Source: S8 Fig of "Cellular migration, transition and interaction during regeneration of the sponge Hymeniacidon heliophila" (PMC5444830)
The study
The authors let internal tissue of wild-collected sponges attach to glass coverslips placed inside a cut. They then remove the coverslip, which starts regeneration, and film the attached tissue in natural seawater at 18–20°C.

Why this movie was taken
It films a region containing both basopinacocytes (flat epithelial cells attached to the glass) and cells of mesenchymal phenotype, which lie over that layer. A companion movie shows a field with mostly basopinacocytes. The paper identifies basopinacocyte nuclei in the opening image; needle-like silica spicules are also common in this tissue. Single greyscale transmitted-light panel, apparently unlabelled; no added dissociated cells are mentioned. Scale bar 50 µm. The methods give one image every 10 min for up to 16.5 h, which would fit 100 frames, but the printed clock advances only from 00:00:00 to 00:01:39, so it may not show real time and the true duration is unsure.

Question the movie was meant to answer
How do the basal epithelial cells and the mesenchyme-like cells behave over time when both are present in the same field?

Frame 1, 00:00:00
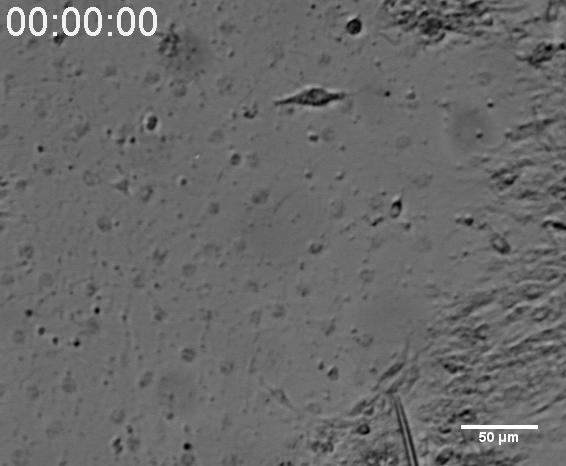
A sponge has no organs to repair, so it regenerates by moving and reassigning cells. Here internal tissue of *Hymeniacidon* has attached to glass, and two cell populations share the exposed surface. Basopinacocytes form a very thin epithelium on the substrate, which in sponges generally anchors the body and secretes adhesive matrix. They are so flat that their borders hardly show; the faint, spaced discs about 10 µm across are probably their nuclei, suggesting that a sheet of broad cells already covers most of the apparently empty area.

Over this sheet lie cells of mesenchymal phenotype, which in sponges typically crawl through or over matrix. One isolated spindle-shaped cell, about 45 µm long with tapered ends, has the polarized form expected of a migrating cell, though one frame cannot show movement. Smaller compact bodies may be rounded cells, fragments or granules. Along one side, denser tissue contains elongated, roughly parallel elements, perhaps cells and matrix fibres aligned by tension, and a silica spicule lies at its edge.

The system therefore starts with an established epithelium and sparse cells over it, beside a thick cell-rich region. The movie tests whether the sheet stays put while the mesenchyme-like cells travel, and whether either population changes shape or exchanges cells with the other.

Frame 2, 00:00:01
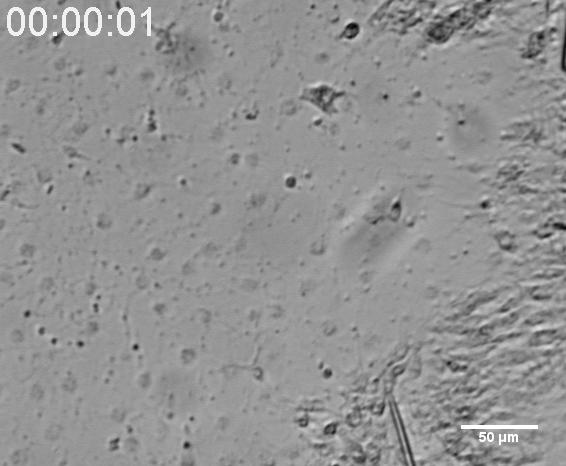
The two populations already behave differently: the epithelium holds its place while the cells over it remodel. The spindle-shaped cell has drawn in its long tapered ends and become a compact, several-pointed body about 30 µm across, yet its centre has shifted only some 6 µm. It is probably retracting old attachments and extending new ones, as crawling cells do when they change direction, with actomyosin contraction the likely driver.

Most of the pale discs keep their positions and spacing, which supports reading them as nuclei of an anchored basopinacocyte sheet. Near the spicule, cells at its tip have rearranged and rounded cells are now more distinct beside it, while the tip has moved only a few micrometres, perhaps pulled by surrounding cells. A small cell nearby now shows long, thin branching processes; it may be the faint elongated cell seen there before, but one interval cannot establish that. The dense tissue keeps its alignment despite local changes. If one printed second is one 10-min image, this remodelling took about ten minutes.

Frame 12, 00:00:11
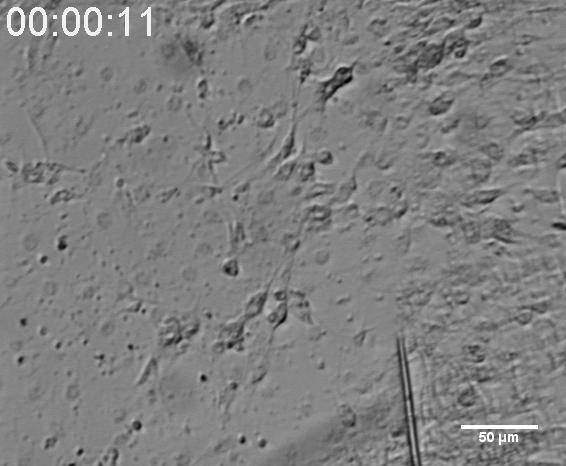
Mesenchyme-like cells have spread over the epithelium from the dense tissue and from beyond the nearby field edge, turning a nearly bare surface into a loose network. They appear first around the spicule and along these margins, then bridge the middle as chains linked by long, thin processes, probably crawling on the sheet's matrix and pulling on one another. Links form and break between images, so the network stays fluid. The gradual spread makes a focus change an unlikely explanation.

Travel is uneven: the cell that was spindle-shaped keeps changing form yet remains within about 15 µm of its place. Beneath this traffic, the probable basopinacocyte nuclei hold at first, then begin to shift. Of about 60, fewer than half can still be followed; these have moved by a median of 4 µm and a few by 8–10 µm, while specks on the glass hold still. The sheet is therefore attached but not rigid, and the crawling cells may already be tugging it, although many discs are simply hidden under cells.

The dense tissue loses much of its parallel alignment as individual cells become distinct, probably loosening as cells disperse. The spicule tip advances about 40 µm, mostly late, presumably carried by cells or shifting tissue. At 10 min per image, this took about 100 minutes.

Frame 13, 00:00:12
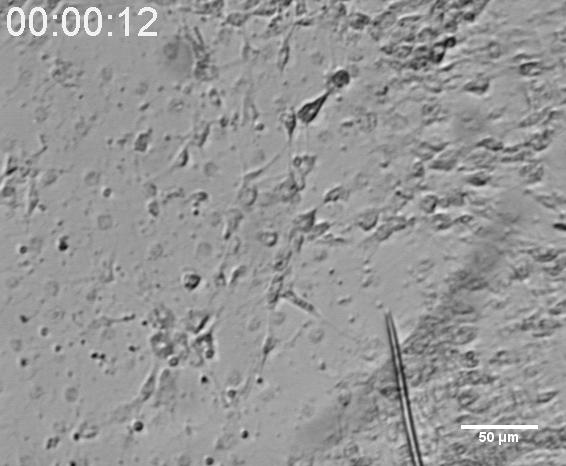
The dense tissue is pulling together beside the spicule while the looser cells keep reshuffling. Its ragged margin has drawn back by roughly 30 µm near the spicule tip, exposing almost bare epithelium with only a few small bodies left behind. A blurred, straight-sided band from something outside the focal plane now lies along the new margin, so its sharp, oblique look is partly optical; the retreat itself is real, because the cells that covered the strip are gone. Such a fast, coordinated change suggests contraction of linked cells and matrix rather than each cell crawling away, although some cells may have moved out of focus.

The spicule tip advances another 15–20 µm and the shaft tilts, even as the nearby margin recedes. The spicule is therefore not simply riding with that margin; cells or tension deeper along the shaft probably push and pivot it.

The compact, dark mesenchyme-like body has resolved into a round and a teardrop-shaped part, joined by a thin bridge. It could be two cells separating or a division, and one interval cannot decide. Elsewhere the chains re-form with new links, while the basopinacocyte nuclei that remain visible shift by less than about 1 µm, so the sheet does not follow the retreat in this step.

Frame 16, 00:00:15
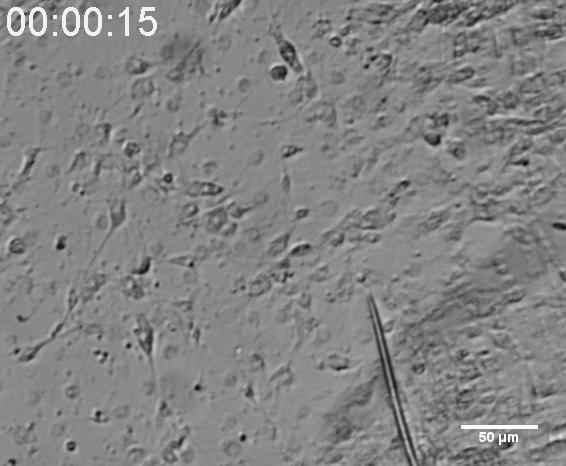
The mesenchyme-like cells keep trading partners rather than building a stable network. The dark pair draws into one lobed body, then parts into an elongated and a round cell, which lie side by side about 35 µm away. This rejoining weakens my suggestion of a division; they are more likely two adherent cells that pull each other along. A rosette beside the chains holds briefly, then disperses, leaving a long-tailed spindle cell, while farther out a tailed cell joins a chain of about 110 µm. Tails like these probably mark attachments that release late.

The dense tissue does not keep retreating: its oblique edge mostly holds, and scattered cells re-enter the bare strip beside the spicule. The contraction was probably a brief pulse, although the edge loses some of its sharpness only because the blurred band lying along it shifts. The spicule tip still moves about 15 µm, mostly in the last step, as the shaft slides and tilts slightly.

The basopinacocyte nuclei that can still be followed shift by a median of about 3 µm, much less than the cells above them but more than nothing. Some small dark bodies do stay exactly in place, and are therefore probably granules or debris rather than crawling cells.

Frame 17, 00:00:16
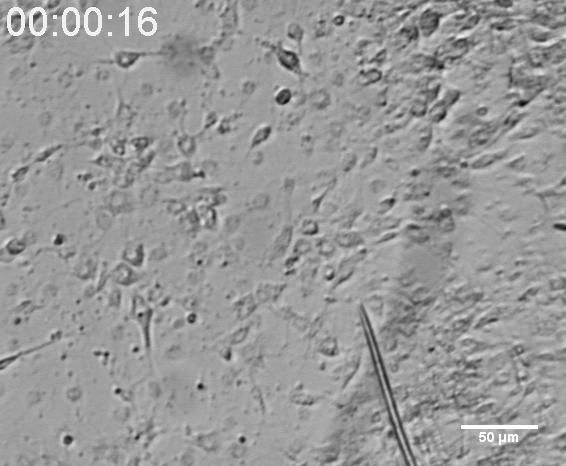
The dense tissue opens up: a sparsely populated gap beyond the spicule tip, small one image earlier, now spans roughly 70 µm, and the aligned cells that bordered it have been replaced by scattered ones. Because fixed bodies on the glass, including one beside the gap, barely shift, this is not stage drift. Probably linked cells and matrix pulled apart under tension, as in the earlier retreat, though cells may also have left the focal plane. Above the gap, formerly streaky tissue now shows more distinct, rounded cells, consistent with loosening.

The spicule tip reverses, dropping back about 9 µm as the shaft tilts further. Its movement is therefore not steady transport but probably follows a shifting balance of pulls.

Over the epithelium, the dark pair separates again: the round cell lies about 15 µm farther on while its elongated partner stays. The long chain has broken up, clusters re-form elsewhere, and one cell advances about 12 µm with its tail trailing, as expected of late-releasing attachments.

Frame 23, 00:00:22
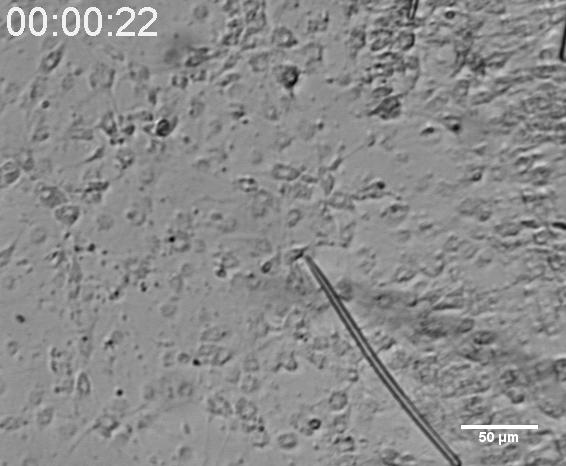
The dense tissue's gap proves temporary: it clears further until its centre is almost empty by clock 18, then cells move back in from its margins and largely repopulate it. Tissue that can tear open and refill within about an hour, if each image is 10 min, is probably held by short-lived cell–cell and matrix contacts.

The epithelium no longer keeps its original layout. Only about eight of the roughly 60 probable nuclei seen at the start can still be followed, about 8 µm from their starting places, and the initial pattern is almost gone while specks on the glass hold. Some discs are merely hidden, but the sheet is probably also being stretched and rearranged under the crowd of cells.

The spicule tip resumes its advance, by about 48 µm, in uneven steps as the shaft swings nearly 20°. Two more spicules enter at the field margins, so skeletal elements are moving with cells or tissue, probably pushed and pulled by many cells.

The dark round cell travels about 80 µm across the epithelium, apparently the same cell throughout, while its partner changes shape but ends about 11 µm from its start. It therefore migrates independently, which weakens my suggestion that the two pull each other along. Around it, chains dissolve and small clusters re-form.

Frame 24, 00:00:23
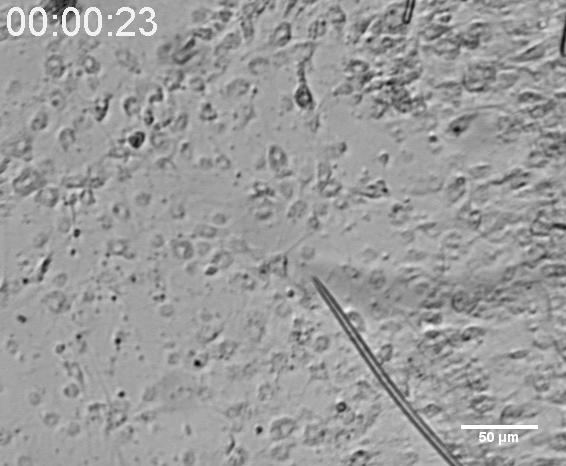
The spicule reverses again, its tip sliding back about 15 µm almost along its own axis with little tilt. Oval cells lie against the shaft on the dense-tissue side, while the cells that touched the tip are left behind. Cells or tension along the shaft probably draw it back, though pushing at the tip cannot be excluded. The two edge spicules shift only a few micrometres, in different directions, and dark bodies on the glass stay put, so the pulls are local and this is not drift.

Beside the shaft, the dense tissue rearranges without reopening a clear gap: oval and rounded cells are now more distinct among the streaks, although the shifting blurred shadow there suggests that some of this reflects tissue at another depth.

Over the epithelium, the dark round cell travels another 20 µm. Another dark cell advances about 16 µm with a long strand behind it, probably a late-releasing attachment. Neighbouring chains break into more separate cells, again showing short-lived contacts.

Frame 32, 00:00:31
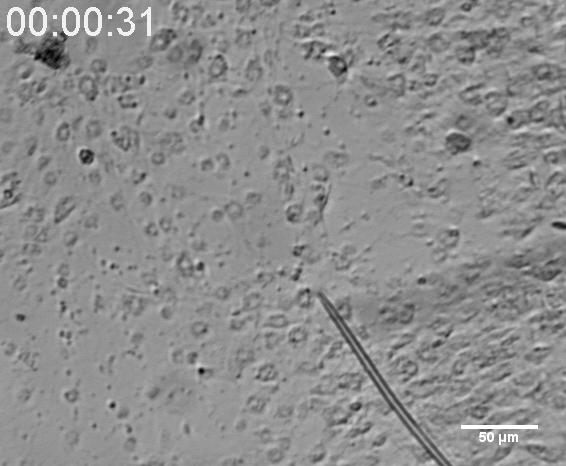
The dense tissue opens again beyond the spicule tip, and this time the opening persists. Cells thin out over the first few images, leaving a sparse zone roughly 60 µm across above an oblique, cell-rich band beside the shaft. A granular cell there appears to round up to about 16 µm and then hardly moves, probably having lost neighbours that held it stretched.

The probable basopinacocyte nuclei are not simply fixed beneath this. Most cannot be followed; those that can shift by a median of about 6 µm, although a few discs and close pairs keep their place. At least one far from the dense tissue has stayed within about 7 µm since the start. Attachment therefore varies across the sheet, and whether it tears with the overlying tissue cannot be seen.

The main spicule only jitters, its tip finishing about 10 µm farther back, while both edge spicules withdraw from the field; each is evidently pulled by local tissue.

Over the epithelium, most chains give way to separate, compact cells. The dark round cell covers about 37 µm early, steps back, then lingers, so its migration is intermittent. The tailed cell becomes many-pointed, triangular, spindle-shaped and finally compact while shifting about 30 µm, consistent with repeated extension and release of attachments.

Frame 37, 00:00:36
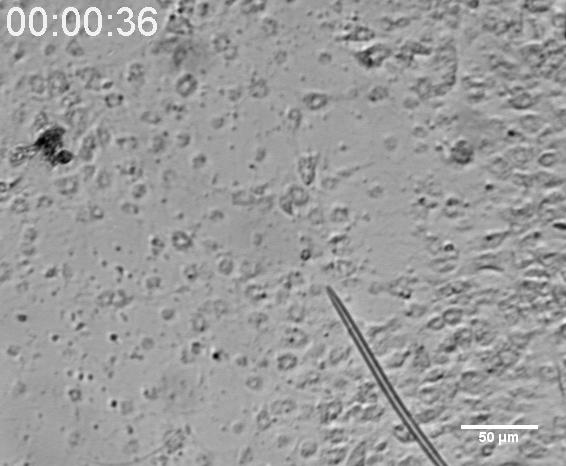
The opening beyond the spicule tip persists: a few scattered cells collect along its far side, but its centre stays sparse and overall grows slightly barer. The cells around it are therefore rearranging along its borders rather than closing it. The blurred band beside the oblique margin stays for two images, fades, then disappears without the cells beneath it being displaced, so it was probably an object above the focal plane, not part of this tissue layer; without it the margin looks less sharply drawn.

The granular round cell stays within about 7 µm, and the spicule tip advances only about 6 µm, so the pulls on both are nearly balanced.

Over the epithelium, a dark, ragged aggregate about 25 µm across first wanders, then jumps roughly 45 µm and another 20 µm to end against the dark round cell, which itself moved only about 15 µm. Jumps this large are faster than the crawling seen in most cells here, so the aggregate could be debris swept by water or hauled by cells as well as a cell cluster; contact alone does not show adhesion or engulfment. Nearer the dense tissue, a compact dark cell re-elongates and shifts about 22 µm, mostly in the last step, again suggesting intermittent migration. Small fixed bodies on the glass rule out drift.

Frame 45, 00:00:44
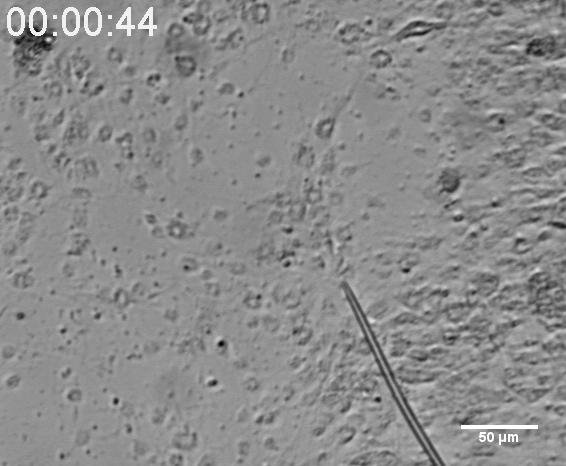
The cells edging the opening have formed a more lasting link, while the opening itself stays sparse, roughly 80 µm across. From the spicule tip, cells line up in a loose column about 100 µm long, whose far cell keeps a long process reaching across bare epithelium. The column persists through most of this interval even as its members shift, unlike the earlier short-lived chains. Shared tension along this edge probably stretches the process.

Across the rest of the sheet, the scattered compact cells also begin to draw apart into denser areas and barer patches, so the gathering is not confined to the opening.

The granular round cell creeps about 20 µm along the opposite margin, so it is not immobile. The spicule tip swings about 11 µm toward the dense tissue and the shaft tilts about 5°, suggesting uneven pulls along its length. A dark, branched cell beyond the opening becomes a spindle about 35 µm long.

The ragged aggregate leaves its site abruptly, moving about 75 µm within two images, then changes outline. A round body still sits against its trailing end in the second image, and the dark round cell is missing from its old place, so it was probably carried along. Several fixed bodies barely move.

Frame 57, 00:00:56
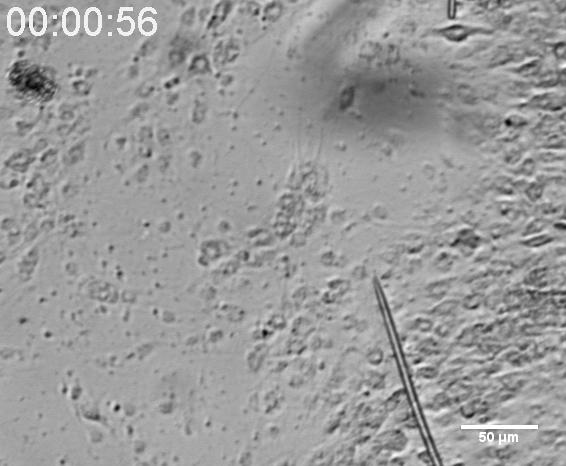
The cells of the column are drawing together instead of staying strung out along the opening. The spicule tip swings away from them toward the dense tissue, mostly before clock 50, moving about 26 µm before settling back slightly, and the link at its tip is lost. The remaining cells then pack into a cluster about 55 µm long, with fine, nearly parallel strands fanning from its free end, probably adhesive processes or stretched matrix. Cell–cell adhesion and contraction probably drive this, but fusion is not shown.

The column's far cell instead leaves, moving about 24 µm in the direction its process had pointed. This revises my last note: the process was probably a leading extension, not one merely stretched by shared tension.

The granular cell holds still, then travels about 40 µm to the near margin and loses its roundness as it rejoins neighbours. A spindle cell beyond the opening shifts about 27 µm without rounding up. The opening persists; the blurred shadow now over it is probably an out-of-focus object, since cells remain visible through it.

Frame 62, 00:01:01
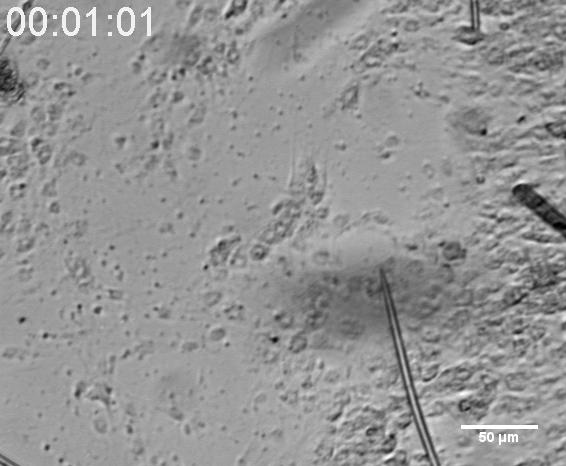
The mesenchyme-like cells are settling into position more than travelling. The cluster beside the opening keeps its fine strands anchored, but its free end thins and its cells gather into an oblique band next to a neighbouring group. This lasting contact suggests firmer adhesion than in the earlier chains. The column's former far cell stops, changing shape within a few micrometres.

At the opposite margin, a granular cell with a dark inclusion moves about 20 µm from the dense tissue toward the opening, mostly early, and then holds. It comes to lie over a pale round blur that has been fixed there since the start, so the broad outline around it is not evidence that the cell has spread. The opening stays sparse. The spindle cell near the far edge draws in its long ends, and a spicule tip comes to lie against it, while the main spicule advances only about 6 µm.

A dark rod about 10 µm wide appears, reorients and returns, probably a diatom or other seawater organism. Blurred shadows also jump from place to place between images, as expected of bodies passing above the focal plane, and the cells beneath them are not displaced.

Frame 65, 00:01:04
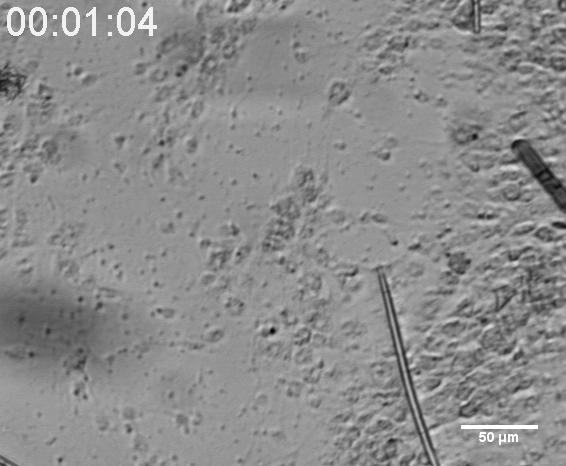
The mesenchyme-like cells keep changing shape while travelling little, so the settling noted before continues. The cluster beside the opening holds its oblique line but packs slightly shorter, from roughly 65 to 55 µm. Its fan of strands remains at the free end, fainter in the last image, so the cluster is still anchored to the sheet while its cells are held increasingly by one another. A pointed cell across the opening, probably the column's former far cell, rounds to about 15 µm and keeps a thin tail toward the cluster, as expected if its rear attachment releases late.

At the dense margin, a ragged granular cell, briefly drawn out toward the spicule tip, becomes star-shaped again and shifts about 8 µm. Far out on the epithelium, a branched cell contracts, then two bodies lie about 18 µm apart. The smaller sits where a probable basopinacocyte nucleus, pale at first and later compact and dark, had stood until the branched cell crawled onto it. The branched cell has therefore more likely moved past a stationary neighbour than divided.

The main spicule barely moves, suggesting balanced pulls. The rod pivots between images without dragging cells beneath it, and its cross-walls favour a diatom chain or other filament over sponge tissue.

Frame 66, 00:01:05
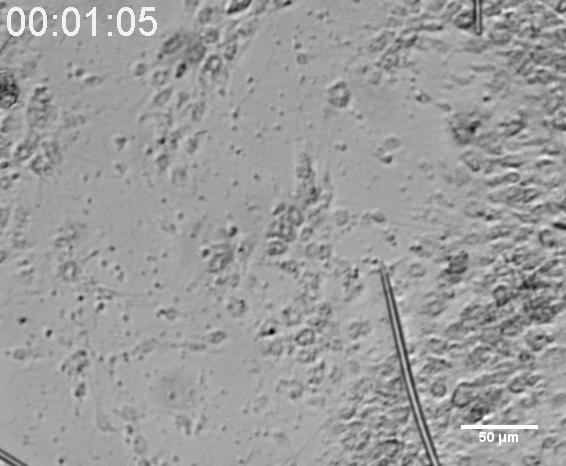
The mesenchyme-like cells keep their places and change mainly in shape, so the field remains settled. The cluster beside the opening holds its oblique line, and its fine, nearly parallel strands are clearer again at the free end, probably through a small shift in focus; the cluster is still anchored to the sheet. The rounded cell across the opening stays within a few micrometres.

Far out on the epithelium, the two bodies remain about 18 µm apart, and the smaller one keeps its place. The larger changes from a compact, branched form to a broader oval with granules around a paler centre, probably a cell flattening onto the sheet. Nearby, an elongated body becomes distinct along a thin line of cells and processes.

The rod has left and the dark shadow has cleared, yet the tissue beneath is not displaced, supporting their reading as outside bodies. The main spicule tip shifts only about 2 µm, so the pulls on it remain nearly balanced.

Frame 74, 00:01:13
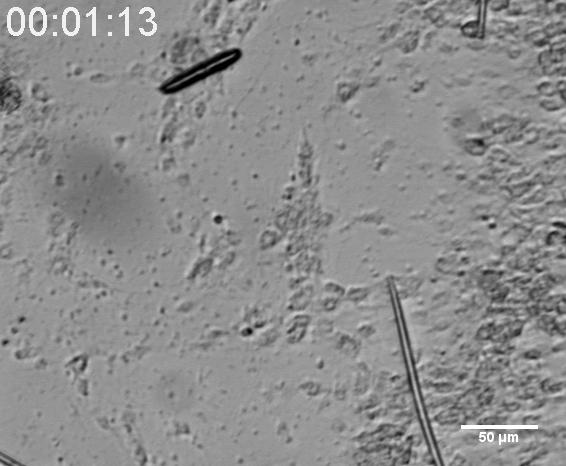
The cells around the opening now form a firmer, smoother boundary. The cluster beside it lengthens from roughly 65 to 90 µm and straightens into a wedge with a pointed free end, while a curved row of cells links its base to the spicule tip. Cells just ahead of the spicule thin out early and the concave edge then persists, suggesting adherent cells under shared tension. A contractile cable is possible but cannot be seen here. The spicule tip slips back about 8 µm, perhaps under the same pull.

At the dense margin, the granular cell with the dark inclusion shifts about 10 µm but does not fill the opening.

Farther over the epithelium, the two bodies stay together, about 15 µm apart. The larger becomes narrow and elongated, so its apparent flattening was transient.

A granular, ovoid organism about 60 µm long, probably a ciliate, and several rods pass through without obviously displacing fixed bodies on the glass, so the boundary change belongs to the sponge.

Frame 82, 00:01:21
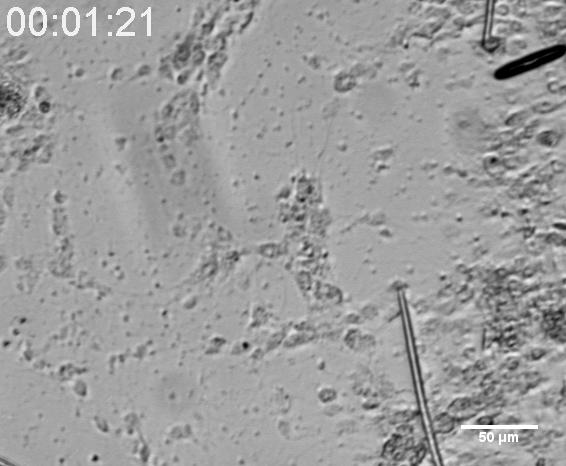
The boundary around the opening did not last: the cluster beside it is pulling back from its free end. Its pointed tip blunts and retreats about 30 µm, mostly by clock 77, while fine strands remain over the bare epithelium, at least one running toward the rounded cell across the opening. These are probably retraction fibres or stretched matrix left by attachments that release slowly. The curved row to the spicule tip also opens, so my suggestion of firm shared tension there was overstated.

Late in the interval, a cell with a thin process links the cluster to the group on its other side, and cells below line up in a loose row about 100 µm long. Cells also form a streaky band near the far edge. Contacts are thus being redistributed rather than simply lost.

The granular cell with the dark inclusion moves about 14 µm away from the opening, which stays sparse. The spicule tip slips back about 9 µm, mostly late. Ciliate-like bodies and rods again pass through.

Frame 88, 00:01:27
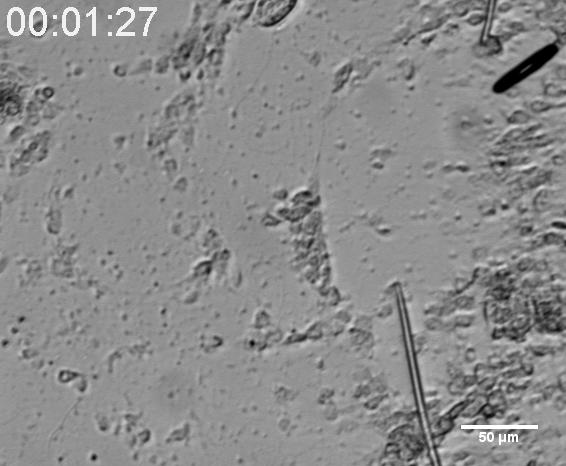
The cluster beside the opening is tightening on itself rather than keeping its new outward link. The cell bridging it to the neighbouring group is drawn into its flank by about clock 85, leaving the two groups apart, and the cluster narrows to a wedge with a straight edge along the opening. Its free end retreats only about another 10 µm, so the earlier pullback has slowed. Cell–cell adhesion and contraction probably drive this.

The rounded cell across the opening becomes elongated in line with the surviving fine strand. That suggests the strand carries tension, although the cell could be polarizing on its own. The loose row below the cluster persists.

At the dense margin, the granular cell with the dark inclusion loses its clear outline among increasingly aligned, elongated cells, yet the opening stays sparse. A thick dark rod there pivots steadily by about 15°, perhaps moved by tissue beneath it, while the main spicule shifts only about 2 µm. A ciliate-like body reappears only at the end.

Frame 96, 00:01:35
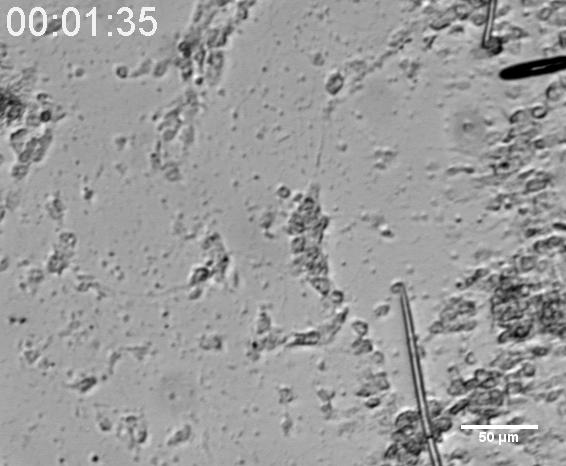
The cluster beside the opening is joining the row of cells below it. From about clock 90, cells at its base bridge the two, and a curved chain persists to the end. The cluster also shortens slightly at its free end, as its smooth wedge breaks up into distinct, rounded cells. Adhesion therefore seems to redistribute along the group while the cells stay individual.

The cell across the opening shifts about 6 µm and rounds up, mostly in the last step, although the fine strand beside it survives. Its earlier elongation was reversible, so the strand need not be a strong, steady pull.

At the dense margin, streaky alignment gives way to separate oval and round cells, beginning around clock 91. Beside the shaft, elongated cells separate from the dense tissue and gather into a triangular group about 30 µm across, so cells there are also pulling into islands. Local tension has probably relaxed, though focus may contribute. The dark rod turns another 20° or so early, then nearly stops; a link to the tissue remains unproven.

A granular sphere about 16 µm wide crosses the epithelium unevenly for some 90 µm, then leaves. It could be a detached sponge cell or a seawater organism. The main spicule barely moves, and the opening stays sparse.

